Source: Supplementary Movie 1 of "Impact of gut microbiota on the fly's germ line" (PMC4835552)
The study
The authors remove the extracellular gut bacteria of Drosophila melanogaster by stripping the outer shell from eggs (dechorionation) with bleach, washing them and raising the flies on sterile food. They then study these flies' ovaries and their offspring.

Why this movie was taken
To follow the final stages of embryonic development in the next generation. Wild-type (yw) embryos lie on fly food. Top row (green), 'Control': three embryos from untreated parents. Bottom row (blue-cyan), 'Dechor.': three from bacteria-depleted parents; the label refers to the parents' treatment. The paper names no fluorescent marker; the colours seem only to distinguish the groups. Dissection microscope, 4X, one image per minute. The clock gives time after egg laying; it is printed '19:00 min' but reads as hours:minutes, running from 19:00 to 24:17 in the usable frames. Eggs were laid over 30 min. No scale bar.

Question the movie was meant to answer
How do the appearance and timing of late embryonic development compare between offspring of the two groups of parents?

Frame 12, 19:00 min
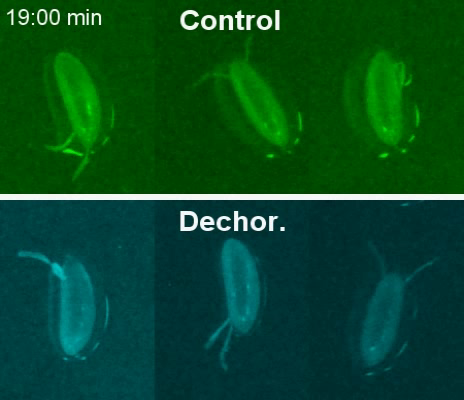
Each egg holds a Drosophila embryo close to becoming a first-instar larva, still enclosed by the vitelline membrane and the outer chorion. The mother's follicle cells built that shell, including the paired dorsal appendages, which help the egg breathe and mark its anterior dorsal side. The mother also stocked the egg with yolk, RNAs and proteins, so a change in her ovary could reach her offspring. The experiment asks whether removing the parents' gut bacteria alters how these embryos finish development, and when.

At 19 hours, all six eggs are intact and none has hatched. Appendages are visible in both groups, so the "Dechor." eggs have kept their own chorions; only their parents were stripped of theirs. At about 25 °C, embryos of this age are normally in stage 17: the cuticle and mouth hooks are formed, muscles twitch, the tracheae fill with air around this time, and hatching follows within a few hours. The frame cannot confirm that stage: the paler margins and darker core could reflect the yolk-filled gut or simply the curved shell, and no tracheae can be made out. Neither group looks visibly ahead, and the 30-minute laying window means small differences in timing will say little.

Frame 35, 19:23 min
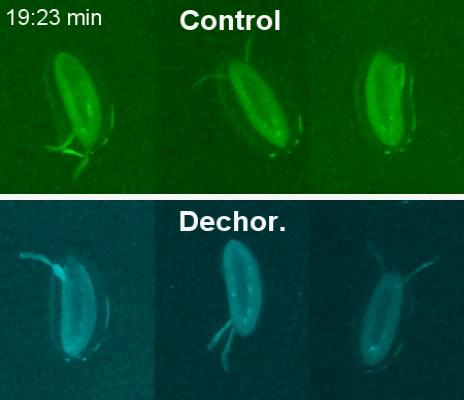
All six embryos remain sealed in their shells through these 23 minutes. Their outlines hold steady and neither group pulls ahead, which is unsurprising because the interval is shorter than the 30-minute laying window. Any cuticle hardening, tracheal filling or early muscle activity going on inside does not show clearly at this magnification, so steady outlines do not mean the embryos are idle.

The one distinct change is in the third control egg: between about 19:04 and 19:08, the free end of its dorsal appendage folds in against the shell and stays there, while the egg body barely moves. The appendage is secreted chorion with no living cells or muscle, so it must have been moved passively. The faint rim around this egg also draws closer over the interval, so a shrinking film of moisture probably pulled the appendage in. A twitch of the embryo could have jostled it, but nothing here shows one, and this is not a sign of hatching.

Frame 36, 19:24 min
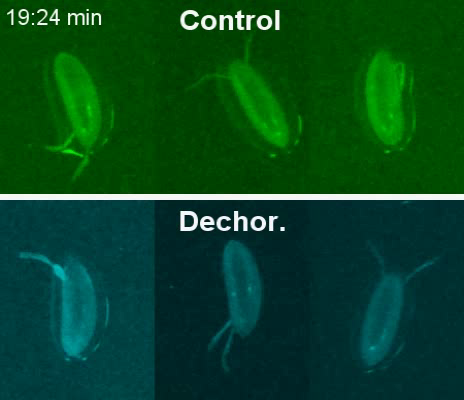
All six embryos are still enclosed in their shells after this one minute, and none has advanced visibly toward hatching. The second embryo from bacteria-depleted parents looks dimmer, but the food around it dims too and its outline and appendages stay put, so this is a lighting change and not a loss of signal from the embryo.

A small bright point near that embryo's anterior end also fades, while two points on its flanks persist. A larva flexing inside the shell could alter such highlights, and muscle contractions are known at this age, but the lighting change alone could explain it. I would not count it as movement, or as air entering the tracheae, which would more likely appear as lasting lines along the body. One minute is also far too short to separate the two groups' timing, given the 30-minute spread in laying.

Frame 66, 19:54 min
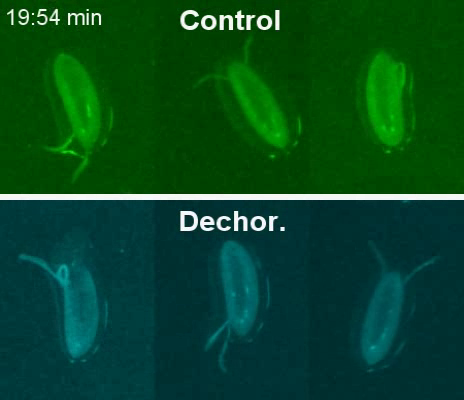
The first embryo from bacteria-depleted parents has probably begun to open its shell, while the other five stay enclosed to 19:54. At 19:36 the solid-looking base of its dorsal appendage becomes an open loop, and within a minute or two a faint haze appears just ahead of the anterior end, where there was none through 19:35. The haze then comes and goes: it is strong around 19:42 and 19:48, absent at 19:50, and strong again at 19:54.

The operculum lies beside the appendage bases, so a larva pressing up that flap would both shift the non-living filament and let a translucent anterior end project and withdraw. Liquid draining from a folded filament could also open the loop, but would explain less well why haze starts at the same time and returns repeatedly. No head or mouth hooks are resolved. One early starter says little about the groups, because thirty minutes only equals the laying window.

In the second egg of that group, the brightness and the anterior highlight are back by 19:28 and then hold, which supports the earlier reading of a lighting change. A moisture rim gathers around this egg from about 19:30.

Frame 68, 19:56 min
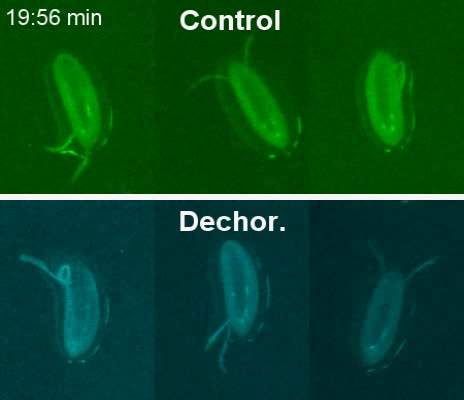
The first embryo from bacteria-depleted parents is probably hatching, the earliest in either group. At 19:55 a translucent, tapering body with a fine bright line along it reaches out from the anterior end, while that end of the egg narrows and is pulled out of shape; by 19:56 it has gone back in and the anterior shoulder is full and rounded again. A larva pushing through the anterior opening and drawing back would do this, and it continues the haze that has come and gone there since about 19:36: fly larvae are known to tear the vitelline membrane with their mouth hooks and force up the operculum with body contractions. The fine line could be an air-filled trachea or a highlight on the cuticle, and mouth hooks cannot be made out. Repeated reaching and withdrawal fits muscle-driven pushing better than shifting fluid.

The third embryo of that group darkens together with its background, then partly recovers, so this is lighting. The other five stay enclosed, and one early hatcher says little about the groups.

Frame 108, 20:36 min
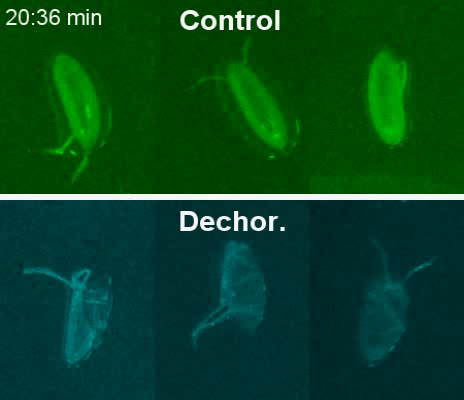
All three larvae from bacteria-depleted parents have now hatched, while all three control embryos remain enclosed. The first stretches far out of its anterior end at 19:59; by 20:00 its shell is empty and creased, and a bright, elongated body, probably the new larva, lies nearby. In the second, haze appears ahead of the anterior end at 20:00, the egg bends and its appendages are drawn together by 20:09, and at 20:10 a long translucent larva trails from the opening, leaving a collapsed shell at 20:11. The third is quickest: its outline changes at 20:30 to 20:31, its shell is empty at 20:32, and translucent shapes lie just ahead of it at 20:32 and 20:34. From first visible haze to empty shell, hatching takes about 24, 11 and 2 minutes.

The third control egg loses its highlights and its anterior edge roughens, but drying could explain this.

Three against none suggests earlier completion of embryogenesis, or earlier hatching behaviour. The study reports an earlier maternal-to-zygotic transition in such offspring. In its companion film, nuclear cycles 11 to 13 are shortened by only about 7.5 minutes, so any large lead would need further time gained later. With few eggs and a 30-minute laying window, the controls' eventual delay matters.

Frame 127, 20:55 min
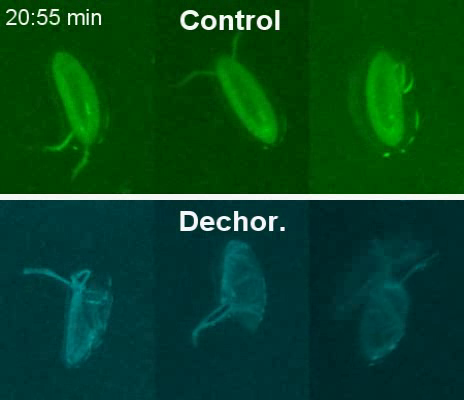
All three control embryos are still in their shells at 20:55, so the bacteria-depleted group keeps its three-to-none lead. The controls have now trailed the first hatching by 55 minutes, longer than the laying window. Age differences alone therefore explain the first larva's lead less easily, although three embryos per group remain few.

The third control egg regains its surrounding rim and highlights by 20:52, and its folded appendage bows outward by 20:53. This reversal favours a moisture film retreating and returning over a lasting change in the embryo. The fluid's source is unclear, and the embryo could have nudged the appendage.

The first two shells from bacteria-depleted parents stay collapsed, as expected once empty. At the third, a broad, bent haze lies across the anterior end at 20:55, obscuring one appendage; nothing is there a minute earlier. Its sudden arrival and elongated, curved form favour a hatched larva crawling past over spreading fluid, though no head or segments can be resolved.

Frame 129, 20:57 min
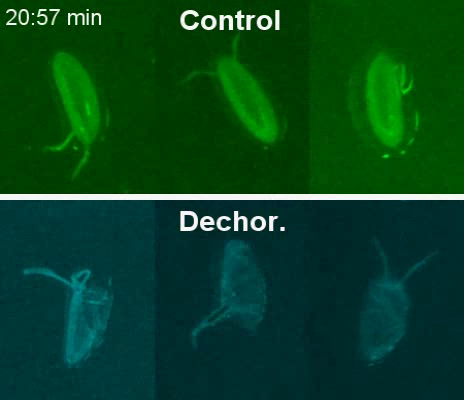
All three control embryos stay enclosed through 20:57, and the three shells from bacteria-depleted parents stay collapsed, so the three-to-none lead is unchanged. Two minutes adds little to the timing comparison.

The informative change is at the third shell from bacteria-depleted parents, where something has come and gone. The haze around its anterior end is gone by 20:56, and both appendages stand clear again. A visit this brief, leaving the shell and filaments in place, favours a passing larva over spreading fluid, which would more likely linger or recede gradually. Newly hatched larvae are known to crawl and forage by waves of body-wall muscle contraction, and a translucent moving body could leave only a blur here. Still, no body is resolved, and neither its identity nor its origin can be told.

The second shell of that group dims sharply at 20:56 together with its background, then partly recovers, so this is lighting and not a change in the shell.

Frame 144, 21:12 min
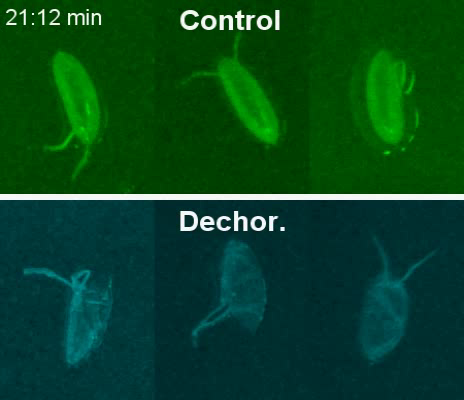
All three control embryos are still enclosed at 21:12, so the lead of the bacteria-depleted group now exceeds the laying window for every larva, not just the first. The last hatching in that group was at 20:32, 40 minutes ago. If both groups shared the same 30-minute laying window, egg age alone can no longer explain the order. Faster embryogenesis or an earlier start to hatching behaviour would both fit, and ordinary variation among three embryos per group is still possible.

The controls stay plump with steady outlines and show none of the anterior haze or bending that came before the second hatching. Their muscles may well be twitching inside, but nothing resolves it.

The empty shells hold their collapsed shapes. In the third, oblique creases gradually sharpen and the bright flecks at its posterior end fade, probably as leftover fluid dries and the unsupported chorion settles. That supports the shell being empty.

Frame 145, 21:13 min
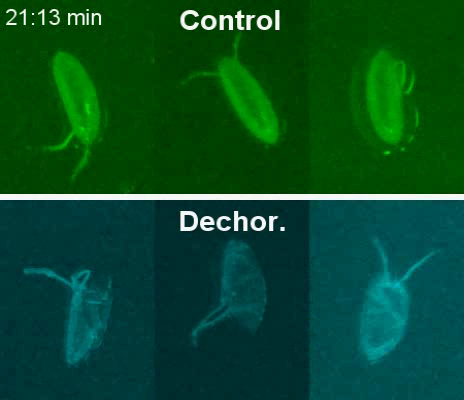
All three control embryos are still enclosed at 21:13, and the three shells from bacteria-depleted parents remain collapsed, so the hatching order is unchanged. One more minute adds almost nothing to the timing comparison.

The third shell of the bacteria-depleted group looks much brighter, but the food around it brightens too, and its outline, creases and both appendages stay where they were. This is a lighting change and not a larva returning or fluid refilling the shell. The brighter view does show the oblique folds and the open, pale interior a little better, with no embryo-like body inside, which agrees with the shell being empty, although a translucent larva would be hard to exclude from one frame.

The control eggs keep their plump outlines, with no bending or anterior haze to suggest that a larva is pushing at the opening.

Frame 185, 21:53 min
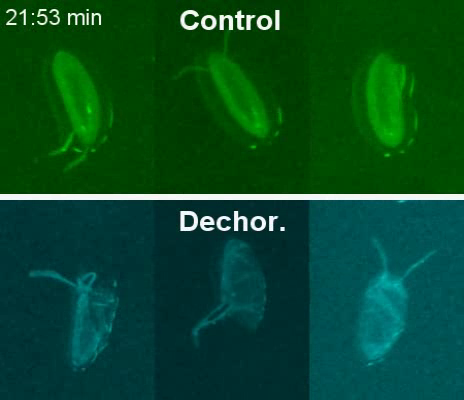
A larva, or more than one, probably crawls past the second empty shell of the bacteria-depleted group. At 21:39 a long translucent body with fine lengthwise streaks lies just ahead of the shell's opening; at 21:40 a curved body lies beside the posterior end and at 21:41 one is beyond it, gone by 21:42. Crawling explains such displacement from minute to minute better than fluid does, though the animal's origin cannot be told. The streaks could be tracheae or highlights on the cuticle.

All three control embryos are still enclosed at 21:53, 81 minutes after the last hatching in the bacteria-depleted group. That gap is now more than twice the laying window, which strengthens the case for a real timing difference, though with only three embryos per group.

Liquid has probably gathered around the first two control eggs. The first egg's appendages fold together abruptly at 21:26, and by 21:33 both eggs have a rim with bright flecks like the one around the third, which has had its rim for most of the movie without hatching, so this is not a sign of hatching. The second control egg at 21:36 to 21:38, and the first empty shell at 21:44, shift as rigid units; realignment of their views could explain both.

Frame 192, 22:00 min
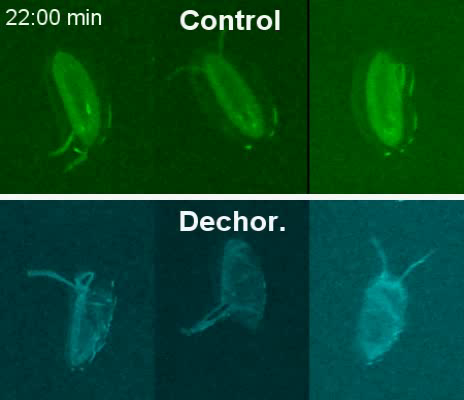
All three control embryos are still enclosed at 22:00, 88 minutes after the last hatching in the bacteria-depleted group, so the timing gap keeps widening without a new event in either group. None of the controls bends or shows haze at its anterior end.

The second control egg appears to move with its appendages and surrounding flecks at 22:00, but a blank strip opens at the edge of its view, so the image was probably shifted. The faint egg-shaped outline beside it a minute earlier, which includes a copy of the bright fleck, is probably a displaced copy of the egg, not a larva.

The second empty shell does change: the hooked tips of its appendages swing outward between 21:58 and 21:59 and stay there, while the shell keeps its place. Such an abrupt passive movement suggests a brush from a passing larva or release from a liquid film, though neither is seen at that moment.

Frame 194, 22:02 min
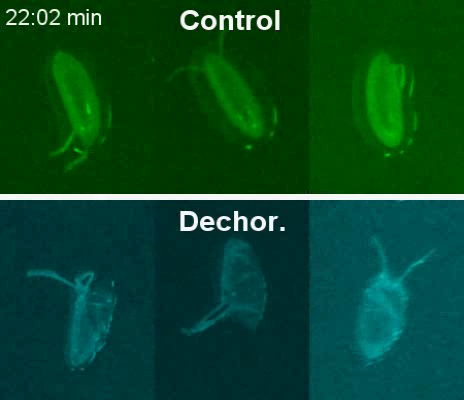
All three control embryos remain enclosed at 22:02, 90 minutes after the last hatching in the bacteria-depleted group. Two quiet minutes hardly change the comparison: the controls stay plump, with no anterior haze or bending to suggest that a larva is pushing at the opening.

The third empty shell dims with its surroundings at 22:01 and then mostly recovers, so that is lighting. A transverse crease and a darker posterior centre look clearer in it at both 22:01 and 22:02, while its outline and appendages hold. The unsupported chorion may be settling slightly as it dries, but altered contrast could also reveal existing folds, and nothing suggests a larva inside.

The second control egg holds its new place after the blank strip closes, so a small passive shift cannot be excluded; either way it says nothing about hatching.

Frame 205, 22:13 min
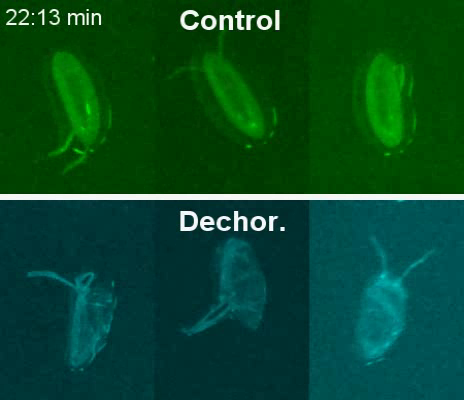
A larva probably passes close to the second empty shell of the bacteria-depleted group: at 22:03 a translucent, streaked body lies ahead of the shell's opening, without touching it in view, and is gone a minute later. All three control embryos meanwhile remain enclosed at 22:13, 101 minutes after the last hatching in that group. They stay plump and keep their positions, with no haze or bending at the anterior end, so the gap grows without any sign that a control larva is about to emerge.

The second empty shell itself changes later. It looks the same through 22:11; at 22:12 and 22:13 its side bearing the appendages looks thicker and brighter, the appendage attachment looks ragged, and a small pale flap stands out beside the posterior end. The transverse fold near the opening is fainter but still there, and the appendages hardly move. The shell is non-living chorion and membrane, so it has probably refolded passively. The abruptness favours a nudge or the release of a liquid film over slow drying, but no body is seen against the shell at that moment; whether the new shape lasts should help separate these from a larva lying underneath.

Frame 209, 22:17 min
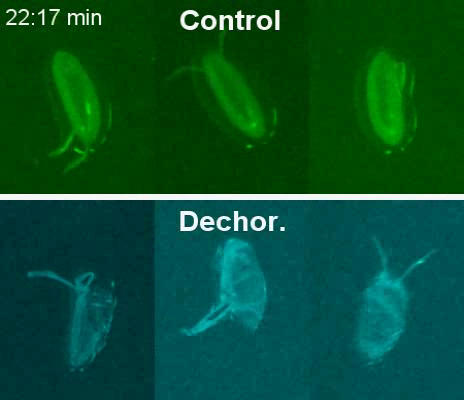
All three control embryos remain enclosed at 22:17, 105 minutes after the last hatching in the bacteria-depleted group. They stay plump and in place, with no bending or haze at the anterior end, so these four minutes only lengthen the wait.

The second empty shell brightens at 22:14, but the food around it brightens equally, so that is lighting. The better view helps with the question left open at 22:13: the thickened side and the ragged edge along it are still there in every frame to 22:17, and neither they nor the appendages move. A larva lying against the shell would probably have shifted by now, so a lasting passive refolding of the chorion is more likely, though what triggered it remains unseen. The transverse fold near the opening shows more clearly in the brighter view.

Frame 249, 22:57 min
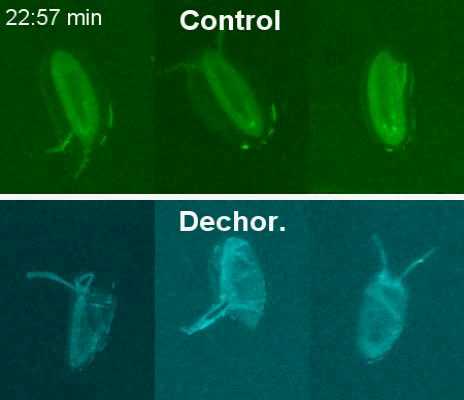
All three control embryos remain enclosed at 22:57, 145 minutes after the last hatching in the bacteria-depleted group. That gap is now more than four times the laying window, so differing egg age is a poor explanation, although three embryos per group still leave room for chance.

Hatched larvae are probably still crawling nearby: at the third empty shell a rounded, translucent body lies beyond the posterior end at 22:53, a speckled one lies beside an appendage at the anterior end at 22:54, and both are gone at 22:55. One larva crossing between them within a minute would fit, as would two, and the shell stays where it was.

The first control egg's surroundings change while its body stays put. By 22:41 one appendage swings closer to the egg's long axis, and by 22:44 the bright streak along its flank has faded. The appendage is non-living, so liquid that had drawn it in probably receded and released it. A push from the embryo inside is possible, but the shell shows no bending or anterior haze.

In the third control egg, the outer rim draws inward and paired bright points sharpen near the end away from its appendage. Shifting moisture could explain both; air-filled tracheae cannot be identified from such points.

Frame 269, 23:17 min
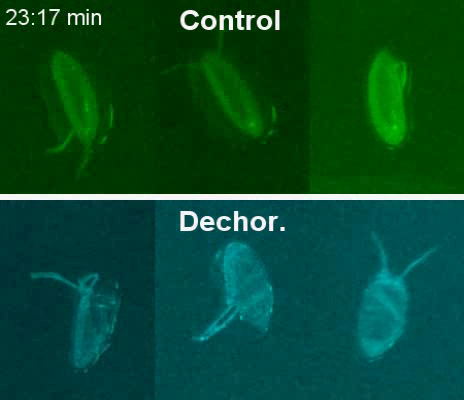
All three control embryos remain enclosed at 23:17, 165 minutes after the last hatching in the bacteria-depleted group. They stay plump and in place, with no haze or bending at the anterior end, so the delay lengthens without a control larva visibly starting to emerge. The first two controls look fainter at 23:17 mainly because their surroundings dim too.

Around the third control egg, the outer rim fades over the interval and the folded appendage stands out as a more open loop. This continues the earlier inward movement of the rim and suggests that moisture is still receding, releasing the non-living filament; the embryo need not have moved.

The second empty shell is disturbed between 22:57 and 22:58: it shifts with its appendages, and its folds change from nearly transverse to clearly oblique, then persist. Realignment could explain the shift but not the new tilt, so a passing larva or a breaking liquid film probably turned or refolded it, though neither is seen at that moment. A rounded, translucent body, probably a larva, does lie some distance ahead of this shell at 23:13 and is gone a minute later. The first shell's small late shift could be realignment.

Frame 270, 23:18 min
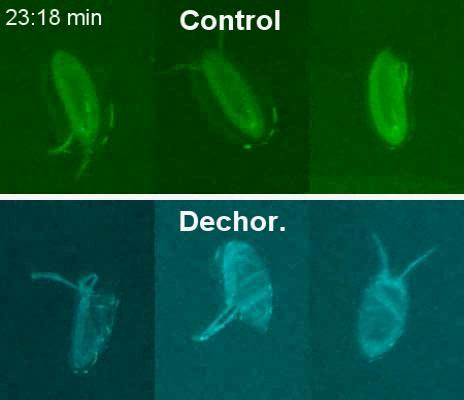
All three control embryos are still enclosed at 23:18, 166 minutes after the last hatching in the bacteria-depleted group. One more minute adds nothing to the timing comparison.

In the first control egg, a small bright point shows near the base of the appendages and one filament looks slightly more bent, but the shell stays plump with no haze or bulge at its anterior end. A new fleck also appears at the rim of the second control egg. Small shifts in the moisture around the eggs or in the lighting could cause all of this, so I would not read it as an embryo starting to push out.

The free margin of the first empty shell looks more squared off near its opening, and the second shell's oblique folds and pointed corner look sharper. Their unsupported chorion may be refolding passively, but image detail is refreshed across the field here, so existing folds may simply be clearer.

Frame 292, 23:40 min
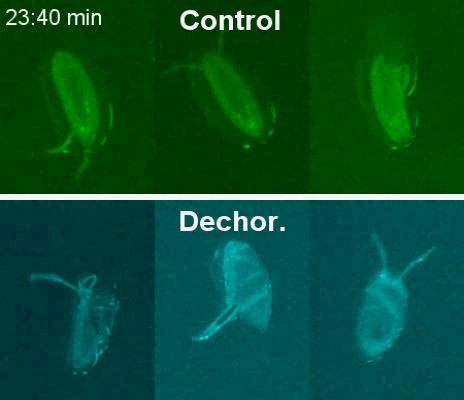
The third control embryo may now be hatching, the first such sign in its group and about three hours after the last probable hatching among offspring of bacteria-depleted parents. Through 23:36 this egg keeps a full, rounded outline. By 23:40 its appendage-bearing end is lost in a haze that extends beyond it, while the body looks narrower and the bright points near its other end have gone. A translucent larva pushing out would fit, resembling the haze seen before the earlier hatchings, but no body or mouth hooks are resolved. A passing larva or fluid could also obscure this end, so an empty shell would be the test.

Between 23:25 and 23:29, the moisture rim returns around this egg and its appendage bows outward. Embryo movement might have contributed, but the rim returned earlier without hatching.

The other two control embryos remain enclosed and plump. Even if this one is leaving, the control group's delay far exceeds the laying window, though three embryos per group remain few.

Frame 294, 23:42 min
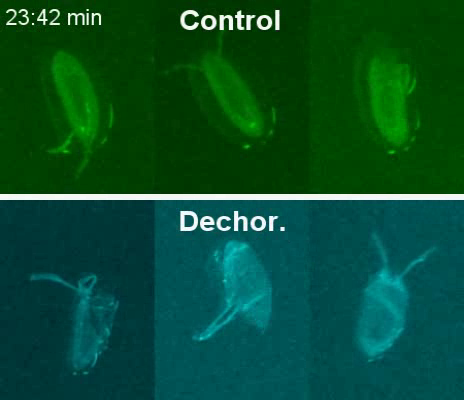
A larva has probably just crawled over the second empty shell of the bacteria-depleted group. At 23:41 a broad, translucent body covers the shell's middle and reaches well beyond it, with a sharp bright margin and fine lengthwise streaks; by 23:42 it is gone. Such a brief visit fits crawling far better than fluid, and this is the clearest sign so far of the passing larvae I had inferred. The streaks could be air-filled tracheae or highlights on the wet cuticle, and the animal's origin is unknown. The shell and appendages stay in place, but the upper folds look weaker and the lower one sharper, probably because the thin chorion was pressed.

The third control embryo has not clearly left. Haze persists at its appendage-bearing end, but the body still looks full with a darker core, so hatching may be under way but is not complete. The other two controls remain enclosed.

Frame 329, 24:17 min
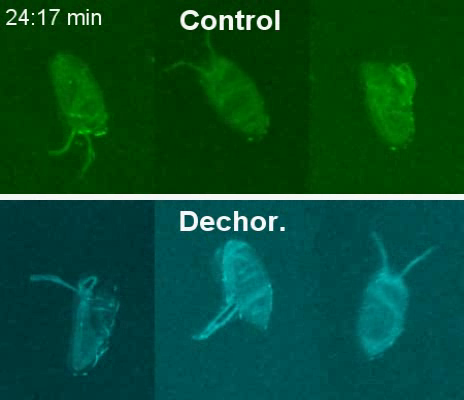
All three control larvae have now hatched, in a tight cluster from 23:54 to 23:59. The first starts to bulge at about 23:50; at 23:53 a rounded, translucent larva with curved bands and bright points swells out of its opening, and by 23:54 only a creased shell is left. The third, suspected of hatching since 23:40, pushes far out and draws back repeatedly, with its body fully inside again at 23:46 and 23:53, and its shell is empty at 23:58. The second shows haze from about 23:48, its larva stretches out at 23:57, and at 23:59 a curved larva lies beside the creased shell; larval bodies are last seen near it at 24:01. Visible hatching thus takes roughly 4, 18 and 11 minutes, a range that overlaps the other group's, so a slower exit is not what delays the controls.

The groups do not overlap: 202 minutes separate the last hatching in the bacteria-depleted group from the first here. At 25 °C, nerve-driven movement is reported to begin at about 17 hours, some 4 hours before hatching (PMC3631234), so hatching near 21 hours is expected and the controls look no faster than usual. Which group is unusual cannot be settled without the temperature. Both groups do hatch, so the visible difference is mainly timing; faster embryogenesis cannot be separated from earlier hatching behaviour. Three embryos per group are few, and because development speeds up strongly with warmth (PMC3998915), a temperature difference could contribute if the groups were filmed separately.

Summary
Each egg holds a late *Drosophila* embryo, living on yolk supplied by its mother inside a shell built by her follicle cells. To finish, a larva is known to tear the inner membrane with its mouth hooks and force open the anterior end by body contractions. All six embryos are enclosed at 19:00. The first embryo from bacteria-depleted parents probably starts to open its shell at about 19:36, reaches out and withdraws, and leaves an empty shell at 20:00; the second follows at 20:11 and the third at 20:32. The control eggs stay full for more than three further hours. The third control starts pushing out at 23:40, and the shells are empty at 23:54 (first), 23:58 (third) and 23:59 (second). Larval bodies are glimpsed leaving or beside the shells, but mouth hooks are never resolved. Between these events larvae crawl past the empty shells for a minute or two at a time, and non-living shells and appendages shift passively, probably moved by moisture or larvae. All six empty shells remain at 24:17.

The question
The movie answers partly. Timing differs clearly among these six: mean hatching is about 20:14 for offspring of bacteria-depleted parents and 23:57 for controls, a difference of about 3 h 43 min, somewhat above the authors' stated average of about 3 h. The gap of 202 minutes between the last of one group and the first of the other far exceeds the 30-minute laying window. The groups look alike at 19:00, and both end as empty shells, so no difference in the outcome is visible. The visible exit lasts about 2 to 24 minutes in one group and 4 to 18 in the other, so the difference arises before hatching becomes visible. Internal appearance cannot be compared, because gut and mouth hooks are not resolved and tracheae cannot be identified with confidence. The movie therefore cannot separate faster embryogenesis from earlier hatching behaviour, or establish bacterial loss as the cause. In the companion film, nuclear cycles 11 to 13 are shorter by only about 7.5 minutes, a small part of this gap. Three embryos per group, and possibly different filming temperatures, limit generality.

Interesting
The control larvae hatch within 5 minutes, the others over 32. The wider spread is about what the laying window allows; the tight control cluster could be chance, or a shared trigger such as disturbance by hatchlings. My confidence is low. Filming many eggs with exact laying times, isolated or grouped, would test it.

Larvae probably pass the empty shells of the bacteria-depleted group at 20:55, 21:39 to 21:41, 22:03, 22:53 to 22:54, 23:13 and, directly over one shell, 23:41. I am fairly confident of larvae, but not of feeding. In other work, washing eggs or removing their chorion changes the microbial products made around the larvae (PMC5519639), so contact with shells could matter for acquiring bacteria, although shells laid by bacteria-depleted mothers may carry few. Labelled bacteria on shells, followed by gut imaging, would test this.

Hatching effort varies. The third early egg empties within about 2 minutes of its first visible change, whereas the first takes about 24 and the third control about 18, reaching out and withdrawing several times. This could reflect larval strength or shell resistance. I am fairly confident of the durations, but not of the cause. High-magnification imaging of mouth hooks and muscle calcium, with measurements of shell stiffness, could distinguish these.

